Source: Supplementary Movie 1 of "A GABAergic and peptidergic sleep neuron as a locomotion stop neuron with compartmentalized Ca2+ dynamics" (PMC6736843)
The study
The authors use optogenetics, mutants and calcium imaging in the nematode Caenorhabditis elegans to ask what RIS, a single neuron with its cell body in the head, does to the behaviour of adult animals.

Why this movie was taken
It is part of the basic description of RIS photoactivation. The animal expresses the blue-light-gated channel channelrhodopsin-2 in RIS. Left half: video of one worm (dark) on an agar plate, kept in view by a tracking system, so position in the frame alone does not show how far it travels. Right half: the pattern sent to the projector, not a fluorescence image; it reads "No Illumination" when no light is sent. Light is aimed at the anterior part of the body. The methods give young adults on unseeded plates, 470 nm light at 1.8 mW/mm², and 10 s without light, 10 s with light, 10 s without; whether this file follows that timing or plays in real time is not stated. No clock or scale bar is visible in the frames supplied; exact strain not stated.

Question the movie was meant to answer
Does activating RIS with light change the worm's movement or posture, and what happens when the light goes off?

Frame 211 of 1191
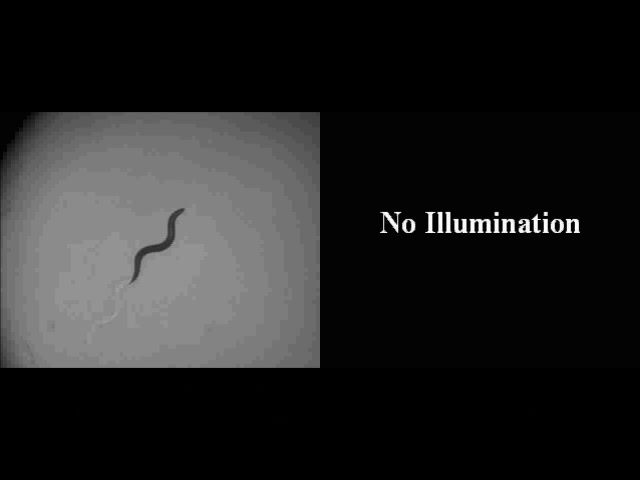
The worm is in its baseline state, with the channel in RIS not being driven, and its posture fits ordinary forward crawling. Its body holds alternating dorsal and ventral bends while the projector sends no light. A faint groove in the agar continues the same wave behind the more finely tapered end, so that end is probably the tail and the opposite end the leading head. A single frame cannot give speed or rule out a brief pause.

Crawling is known to depend on cholinergic motor neurons that contract body-wall muscle on one side while GABAergic motor neurons relax the other. Proprioceptive coupling passes each bend from head to tail, and premotor interneurons such as AVB and AVA bias the circuit toward forward or backward movement. RIS is a single interneuron with its process in the nerve ring; it releases GABA and neuropeptides, including FLP-11, and is best known for quieting movement during sleep.

Channelrhodopsin-2 will let blue light on the anterior body depolarize RIS in this awake adult. The experiment asks whether that alone alters travel or posture, and whether any effect reverses in the dark. Because worms also sense blue light, the response would need a control lacking functional channel.

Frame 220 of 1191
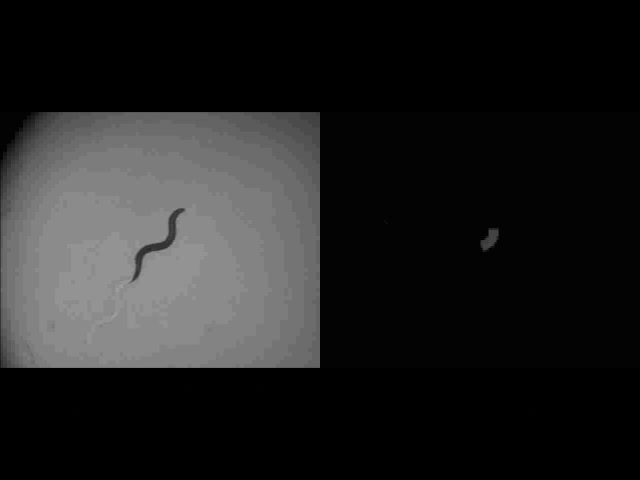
RIS stays undriven for almost all of this interval, and the worm shows no response. The projector switches from dark to a small light patch only in the last frame. Laid over the animal, the patch follows the bend in the anterior trunk, from about a quarter to half of the way back from the leading end, and leaves the head itself dark. RIS has its cell body and nerve-ring process in the head, so this pattern would probably miss it unless light scatters forward. Its place in the half away from the groove fits the earlier choice of head.

Channelrhodopsin-2 is known to open within milliseconds and pass cations, so any light that did reach RIS should soon bring calcium entry and transmitter release. Fast GABA signalling could act quickly, whereas FLP-11 acting through G-protein-coupled receptors would probably take longer. None of these steps is visible here.

The trunk hardly moves: it keeps its alternating bends, and the tail stays next to the same stretch of groove. The head tip curves slightly more, small enough to be an ordinary head swing. Because this near-stillness is already present before the patch, the light cannot have caused it; the worm is probably in a slow or briefly paused phase.

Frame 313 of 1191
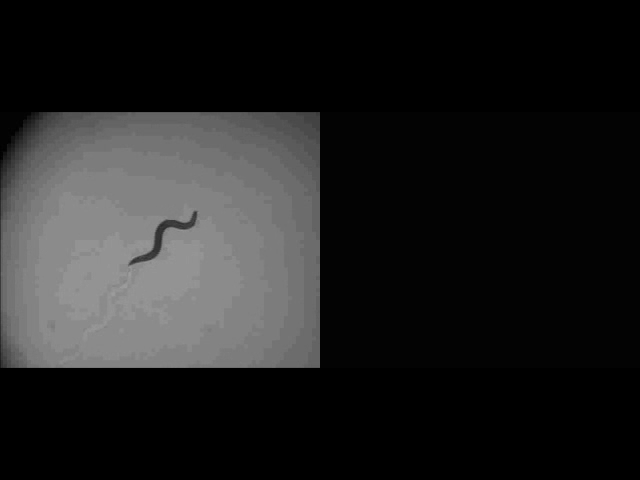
The worm starts slowly and then crawls forward steadily, so the brief light patch did not produce a lasting stop. For about the first twenty frames its bends hardly move along the body. They then travel tailward by 4–5% of body length every ten frames, about a third of a body length in all. The bend just behind the head moves to mid-body, the bend ahead of it in sequence passes toward the tail, and the head adds new bends by swinging to alternate sides. The tail pulls away from the older groove and leaves fresh track, confirming real travel despite the tracking. The opposing motor neurons and muscles are therefore passing the wave backward.

The patch vanishes within about three frames. Because it lay on the trunk behind the head, it probably did not drive RIS at all and may simply mark the projector starting its programme. Channelrhodopsin-2 is known to close within tens of milliseconds in the dark, so even a pulse that reached RIS would probably release too little transmitter, particularly FLP-11, to quiet the circuit. The slow start was already under way before the patch, so this interval is best read as baseline.

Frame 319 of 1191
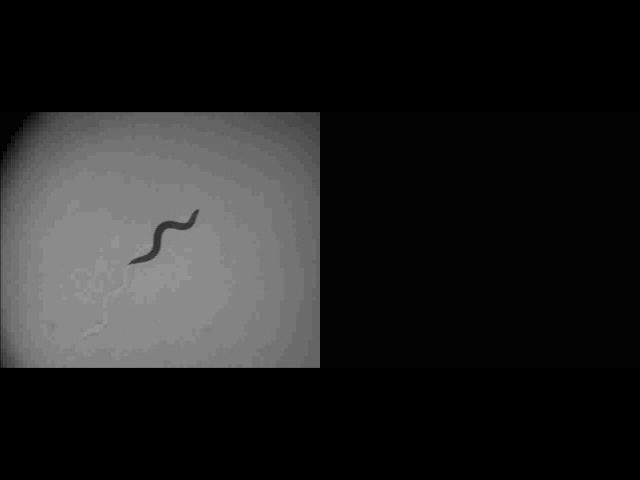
The worm keeps crawling forward, although so short an interval shows only a small step of it. The trunk bends slip tailward by about 2–3% of body length, the distance expected at the pace the worm had just reached, so there is no pause. The tail has barely left its stretch of track. The head moves most: its sharp curl opens and the tip reaches slightly farther forward. Head and neck muscles, which head motor neurons control partly independently of the trunk, are probably partway through an ordinary head swing.

The projector panel shows neither a light patch nor the "No Illumination" label. The methods give 10 s without light before stimulation, so the blank panel most simply marks that programmed dark stage, and nothing here shows RIS being driven. Sustained loss of wave propagation during a visible patch would be needed to suggest RIS-dependent arrest.

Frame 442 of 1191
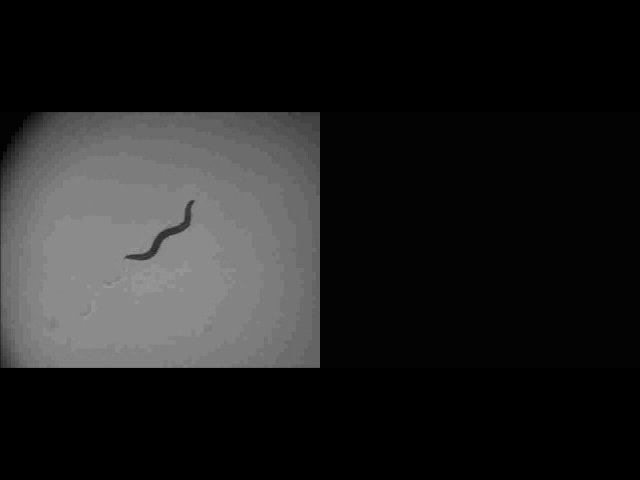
The worm keeps crawling forward, so its motor circuit is still passing bends from head to tail. The head swings to one side and back while the bends behind it move rearward, by more than half a body length in all. The tail follows, sweeping across the line of travel and returning close to its earlier orientation. The neck changes side about every 45–60 frames, so a full undulation takes roughly a hundred frames and this interval covers slightly more than one. Fresh groove appears between the tail and the older track, confirming travel.

The mid-body bends become shallower late in the interval, while propagation continues. Opposing body-wall muscles are probably contracting with less contrast between sides, or the worm is straightening its course; ordinary variation in crawling could explain either.

The projector panel shows no patch or label, so this change cannot be attributed to RIS activation. The interval is best treated as continued baseline, although a blank panel cannot fully exclude illumination.

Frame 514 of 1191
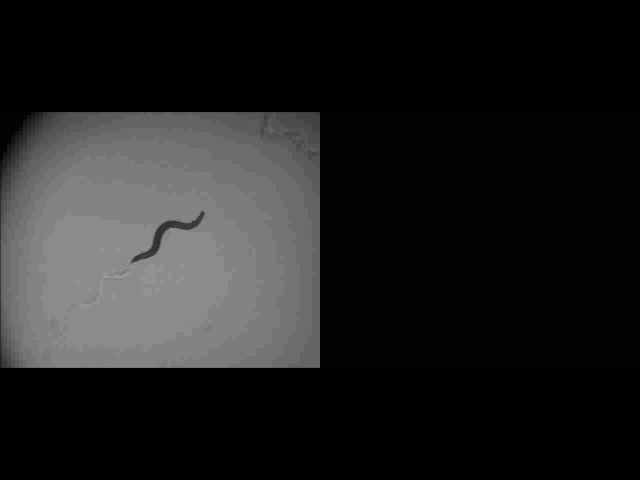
The worm crawls forward without interruption and speeds up, so its premotor circuit is favouring forward drive more strongly. Bends now travel tailward by 6–7% of body length every ten frames, about a third faster than in the last interval, through most of one undulation cycle. The head curls to one side, and that bend then becomes the deep bend of the front half as the head swings back the other way. The tail changes direction as older bends reach it and stays at the end of a lengthening, stepped groove. That groove repeats the body's wave, so each segment is largely following the path of the one ahead, with little slip on the agar.

The shallow mid-body bends I noted before now look like passing variation, because the bend arriving from the head is deeper. Head motor neurons probably produced a stronger bend, which proprioceptive coupling then carried backward.

The projector panel remains blank, and the worm neither stops nor reverses. This is what would be expected if RIS were not being strongly driven, but RIS activity itself is not measured here.

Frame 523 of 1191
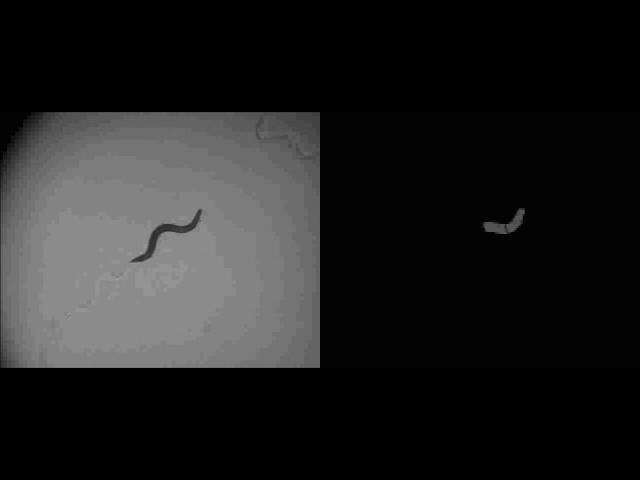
RIS now comes under the light, and its channelrhodopsin-2 should be depolarizing it, although its activity is not visible. The patch covers the animal from the nose to mid-body and follows its curve at this same moment, which supports the earlier head assignment and fits light reaching RIS and the nerve ring. The brief early patch had left the head dark, so this is the first light likely to reach the neuron. The light covers far more than RIS, so selectivity depends on where the channel is expressed.

The dark stage since that early patch lasted 300 frames. If it is the 10 s given in the methods, the movie shows about 30 frames per second and one undulation takes roughly 3 s, plausible for a crawling adult.

No response can be assigned to the light yet. The small head kink relaxes into a smooth curve and the bends slip tailward by about 5% of body length, all essentially before the patch appears, so the worm enters the light crawling forward at its full pace. Any RIS-dependent quieting would require GABA or FLP-11 to act on downstream circuits. If the patch persists, the test is whether bends stop travelling.

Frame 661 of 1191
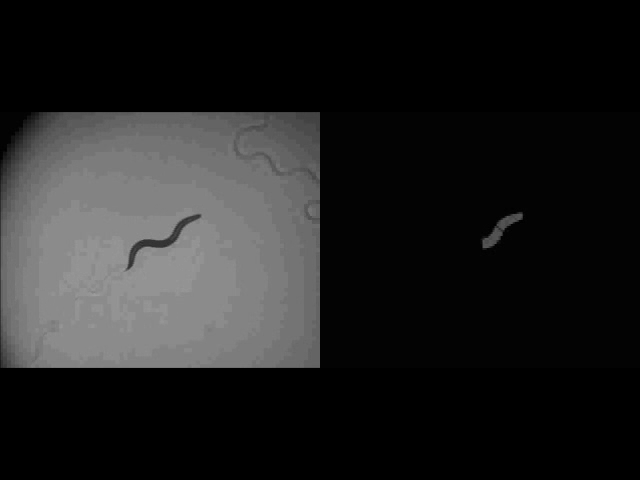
The worm has stopped crawling while the light stays on its anterior body, as expected if RIS activation suppresses locomotion. The stop is not instantaneous: bends first travel further tailward, the head swings over into a hook and the tail pulls forward. Wave propagation then fails, and for about the last half of the interval the trunk holds the same bends and the tail stays beside the same track. Before illumination, a similar number of frames covered most of an undulation cycle, so short sampling no longer explains the stillness.

The body neither straightens nor reverses. Motor neurons may be holding muscle tone while the rhythm halts, although agar adhesion could passively preserve the bends. The head tip slowly uncurls, so the arrest there is less complete. RIS probably inhibits premotor or motor circuits through GABA, FLP-11 or both; the delay alone cannot separate them. Blue-light avoidance usually speeds worms up or reverses them, making it a poorer explanation, but controls are still needed.

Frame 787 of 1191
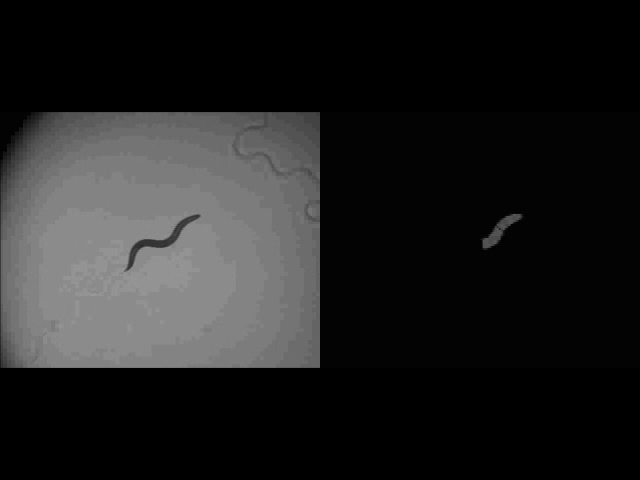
The worm stays arrested for the whole interval while its anterior body remains lit, so the block on locomotion is sustained, not a brief startle pause. The trunk keeps the same bends and the tail does not advance. The head, which was still uncurling before, makes no full swing; the nose only dips slightly once and returns, by less than 2% of body length. The arrest therefore reaches head movement as well, but leaves it not quite silent.

The animal does not shorten or coil, and its bends keep nearly their crawling depth. That argues against a strong body-wide contraction, or a complete loss of tone. Its measured length is about 2% greater than during crawling, close to what can be resolved here, so a slight relaxation is possible. RIS is more likely withholding the drive that moves the wave while body-wall muscles keep some tone, though friction with the agar could still hold the shape passively.

Channelrhodopsin-2 is known to desensitize partly under steady light, but its remaining current could keep RIS releasing GABA and FLP-11. Whether crawling resumes in the dark is the next test.

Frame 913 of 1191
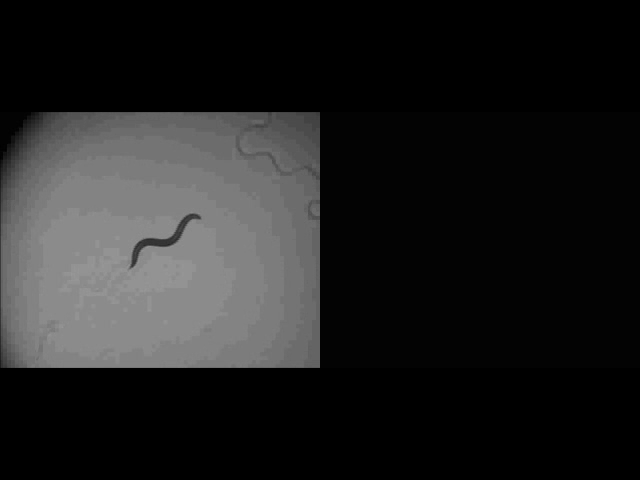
The worm comes out of its arrest after the light goes off, and its first whole-body movement is a short slide backward. It stays still under the light and for about the first 15 dark frames. The head tip then begins to bend, kinks to the opposite side, and finally curls over again. Meanwhile the trunk bends shift headward along the body by about 5% of body length and the tail backs along its own groove, while the older tracks stay put. The bends then turn round and travel tailward, so by the end the worm has roughly regained the ground it lost.

Headward waves are known from backward crawling, which A-class motor neurons drive under the control of AVA (PMC5780044). The reverse circuit was therefore probably released for a moment before forward drive took over, and natural RIS activation has been linked to pauses between forward and reverse movement (PMC7053779). The slide is small, so passive recoil or a chance reversal cannot be excluded.

The head moves slightly before the trunk, as if less tightly suppressed. Channelrhodopsin-2 is known to close within tens of milliseconds, so the lag probably reflects fading RIS activity, transmitter clearance or slower peptide-receptor signalling. Reversibility argues against lasting damage, but a response to light itself could also end in the dark.

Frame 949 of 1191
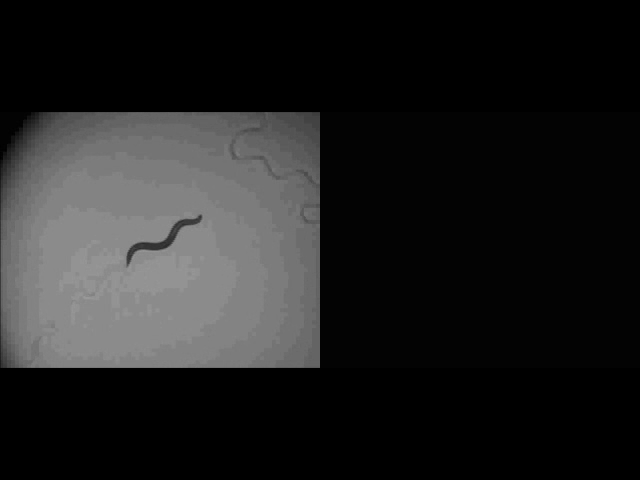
The worm is crawling forward again, but unevenly. Trunk bends first slip tailward almost as fast as before illumination, then slow to about a third of that pace by the end. The head uncurls, straightens, then flicks its tip to the opposite side. The bend behind it slips back along the body, the rear bends shift tailward, and the tail turns to a new angle while pulling a little farther from the older groove. Because the bends stay almost fixed relative to the agar as the body slides through them, this is propulsion rather than head movement alone, and it extends the forward movement that had only just begun in the last note.

Travel is still modest, less than a tenth of a body length, and the backward slide does not recur. Forward premotor drive is probably returning as RIS transmitter or peptide signalling fades, with head bends re-entraining the trunk through proprioceptive coupling. Recovery in the dark strengthens the case for a reversible, light-dependent arrest, but only a control without functional channel could assign it to RIS.

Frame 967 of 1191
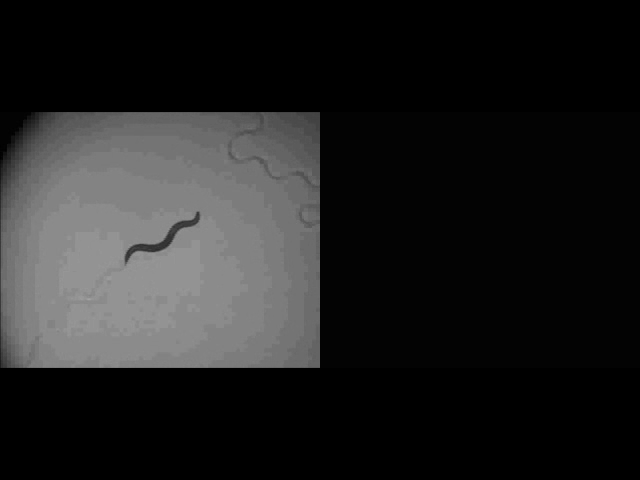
The worm is still early in its recovery, with the head leading and the trunk moving slowly. The head tip keeps bending toward the side it had just flicked to, turning a small kink into a clear hook, which probably means that neck muscles on that side are contracting more strongly as head motor neurons build the next bend. The hook develops gradually, and the projector shows no light patch throughout.

Behind the neck the bends slip tailward by only 3–4% of body length, and the tail stays close to the same stretch of track. That is about a third of the pace before illumination, so the wave is moving but slowed. Lingering RIS signalling could still be damping the motor circuit, or the trunk may be waiting for a stronger bend to arrive from the head; ordinary variation in speed is also possible. If proprioceptive coupling is working, this hook should next travel into the trunk.

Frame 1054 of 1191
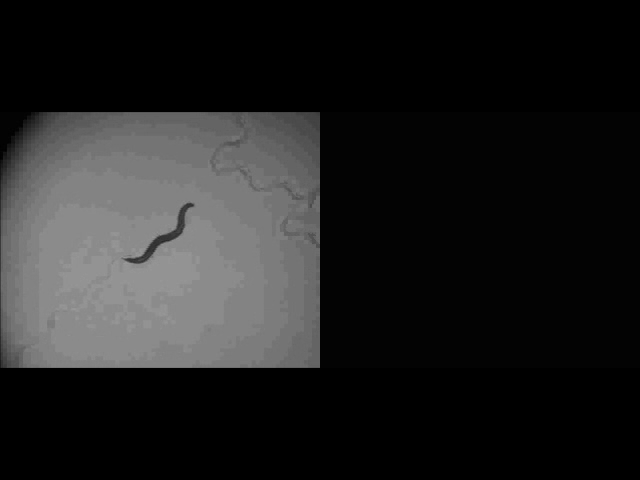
The worm has resumed coordinated forward crawling, so its motor circuit is again carrying bends from head to tail in the dark. The neck hook from the last note does what proprioceptive coupling predicts: it broadens and becomes the first bend behind the head, while the head straightens and then curls to the opposite side. The older bends shift rearward at the same time, and the tail turns to a new angle, so the wave again reaches the rear. Relative to the older grooves, the animal advances about a quarter of its body length and leaves fresh track.

Recovery is gradual. Averaged over the interval, the bends travel at just over half their pre-light pace, quickening toward the end. The neck takes about eighty frames to change side, compared with about forty-five before illumination. Residual RIS transmitter or FLP-11 signalling may still dampen the rhythm; ordinary speed variation could also explain it. The worm neither reverses nor shows an obvious rebound burst, which fits a gradual release of inhibition.

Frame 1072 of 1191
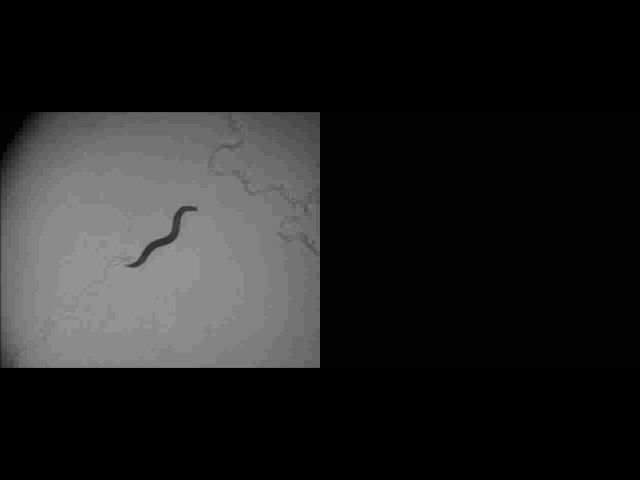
The worm keeps crawling forward in the dark, so the recovered rhythm is holding and is not slipping back into arrest. The head pushes ahead along its last curl, which lengthens into a full front bend, and late in the interval the tip dips slightly farther toward the same side. Head motor neurons are therefore probably still strengthening this half-cycle rather than switching sides.

The bends behind it stay nearly fixed relative to the agar while the body slides through them. The rearmost bend shrinks as it runs out at the tail, and fresh track opens behind the animal. Bends are thus forming at the head and leaving at the tail together, as in coordinated propulsion.

Travel is roughly 5–10% of a body length, at least keeping the pace of the previous interval. Any remaining RIS inhibition is evidently too weak to block the wave, but this fraction of a cycle cannot show whether baseline speed has returned.

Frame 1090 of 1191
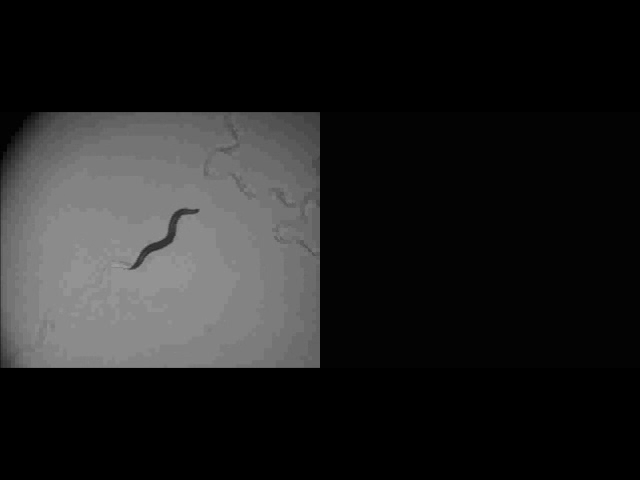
The worm keeps crawling forward in the dark, and its head oscillator now seems to be changing phase. The tip first stays dipped toward the side of its last curl, then straightens as it pushes ahead, and by the end tilts slightly the other way. The half-cycle I described as still strengthening has therefore peaked. Head motor neurons are probably handing contraction from one set of neck muscles to the opposing set, but the tilt is small and needs a fuller bend to confirm it.

Behind the head, the front bend slips rearward along the body. The tail loses its sideways curve and lines up with the trunk as the last bend runs out, leaving more fresh groove behind it. Travel is again only about 5–10% of a body length, so speed holds roughly steady with no sign of rebound. An oscillator that reverses on its own suggests that any leftover RIS inhibition no longer blocks rhythm generation, though it could still slow it.

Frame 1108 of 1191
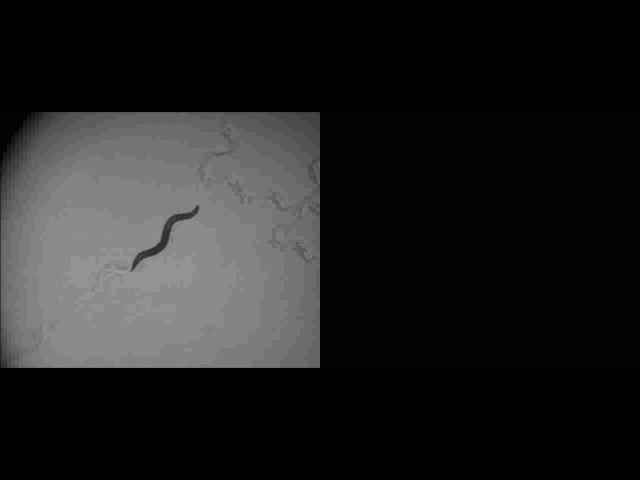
The head oscillator has now switched sides, which confirms the phase change I suspected. The tip's slight tilt grows steadily into a clear hook opposite to its last curl, so the opposing neck muscles are probably now contracting more strongly while the previously active set relaxes. The earlier curl is handed back as the front bend, and the older bends slip rearward with it. The tail swings from trailing along the groove to a steeper angle across it, so the wave reaches the rear as well.

The worm again advances about 5–10% of a body length in the dark, without reversing. The head has gone from one curl to the beginnings of the opposite one in roughly fifty frames, hinting that the rhythm is nearer its pre-light pace than the first recovery half-cycle suggested. The new hook has not peaked, so this is only a rough estimate. Any remaining RIS inhibition, whether by GABA or FLP-11, is probably weak by now.

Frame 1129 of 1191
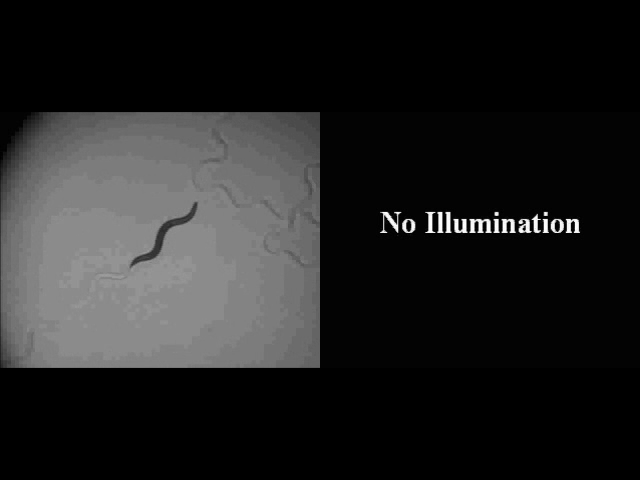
The worm keeps crawling forward, and the opposite-side bend that began at the head is now being handed to the neck. The short hook at the tip lengthens into a broad front bend as the nose pushes ahead, so neck muscle on that side is probably contracting over a longer stretch while head motor neurons keep driving the same half-cycle. The bends behind stay nearly fixed on the agar as the body slides through them, and the tail leaves more fresh groove. Relative to the older tracks, the animal gains roughly 10% of its body length, at least matching the previous interval.

The projector panel returns to "No Illumination" partway through, and crawling continues smoothly across that switch. This suggests that the blank stretch before it was also dark, without proving it, and that recovery is continuing with RIS undriven. The head has not yet swung back, so full return to baseline rhythm remains unmeasured.

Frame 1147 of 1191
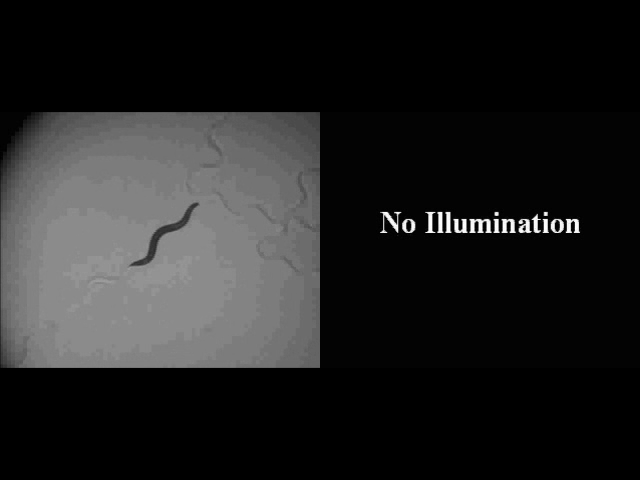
The worm's head oscillator reverses again, so the recovered rhythm is now alternating sides repeatedly while RIS stays undriven. The nose first follows the last bend, then straightens and begins to curl toward the opposite side, leaving that bend behind in the neck. Head motor neurons are probably handing contraction to the opposing neck muscles, although the new curl is still shallow. The trunk bends slip rearward, and the tail swings from a steep angle to lie flatter, so the wave still reaches the rear.

The two latest head-side switches are roughly fifty frames apart, implying a full cycle near a hundred frames. That is close to the pre-light estimate and answers the rhythm question left open in the last note, though only approximately. Forward travel is again just under 10% of body length; the old tracks appear to jump at the end because compression refreshes the background, so this is not a lunge. Residual GABA or FLP-11 inhibition is probably small, but this cannot establish fully restored speed.

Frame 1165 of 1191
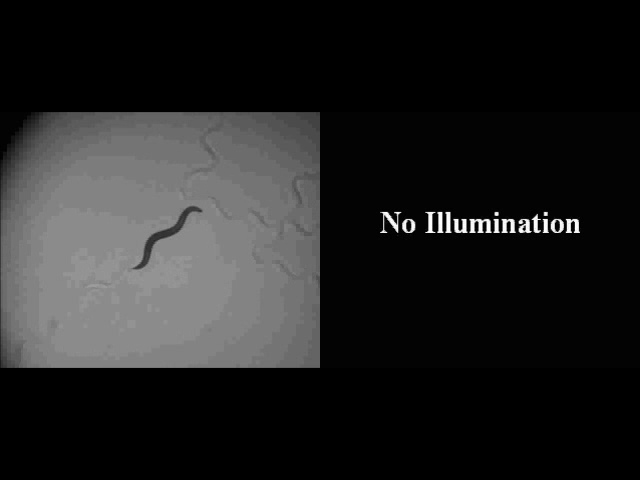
The worm keeps crawling forward with RIS undriven, and the latest head-side switch is now confirmed. The shallow curl from the last note deepens steadily into a rounded hook as the nose pushes ahead. Head motor neurons are therefore probably still increasing contraction on that side while the opposing neck muscles relax. Behind the neck, the established bends slip gradually rearward, and the rearmost bend shortens as it runs out at the tail. New curvature is thus forming at the front as old curvature leaves at the back, consistent with continued head-to-tail coupling.

Relative to the older tracks, the animal gains just under 10% of its body length, much as before, with no reversal or pause. This confirmation strengthens the estimate of roughly fifty frames per half-cycle, near the pre-light rhythm. Any GABA or FLP-11 signalling left from the lit period no longer visibly prevents alternation or propulsion, but small residual slowing remains possible.

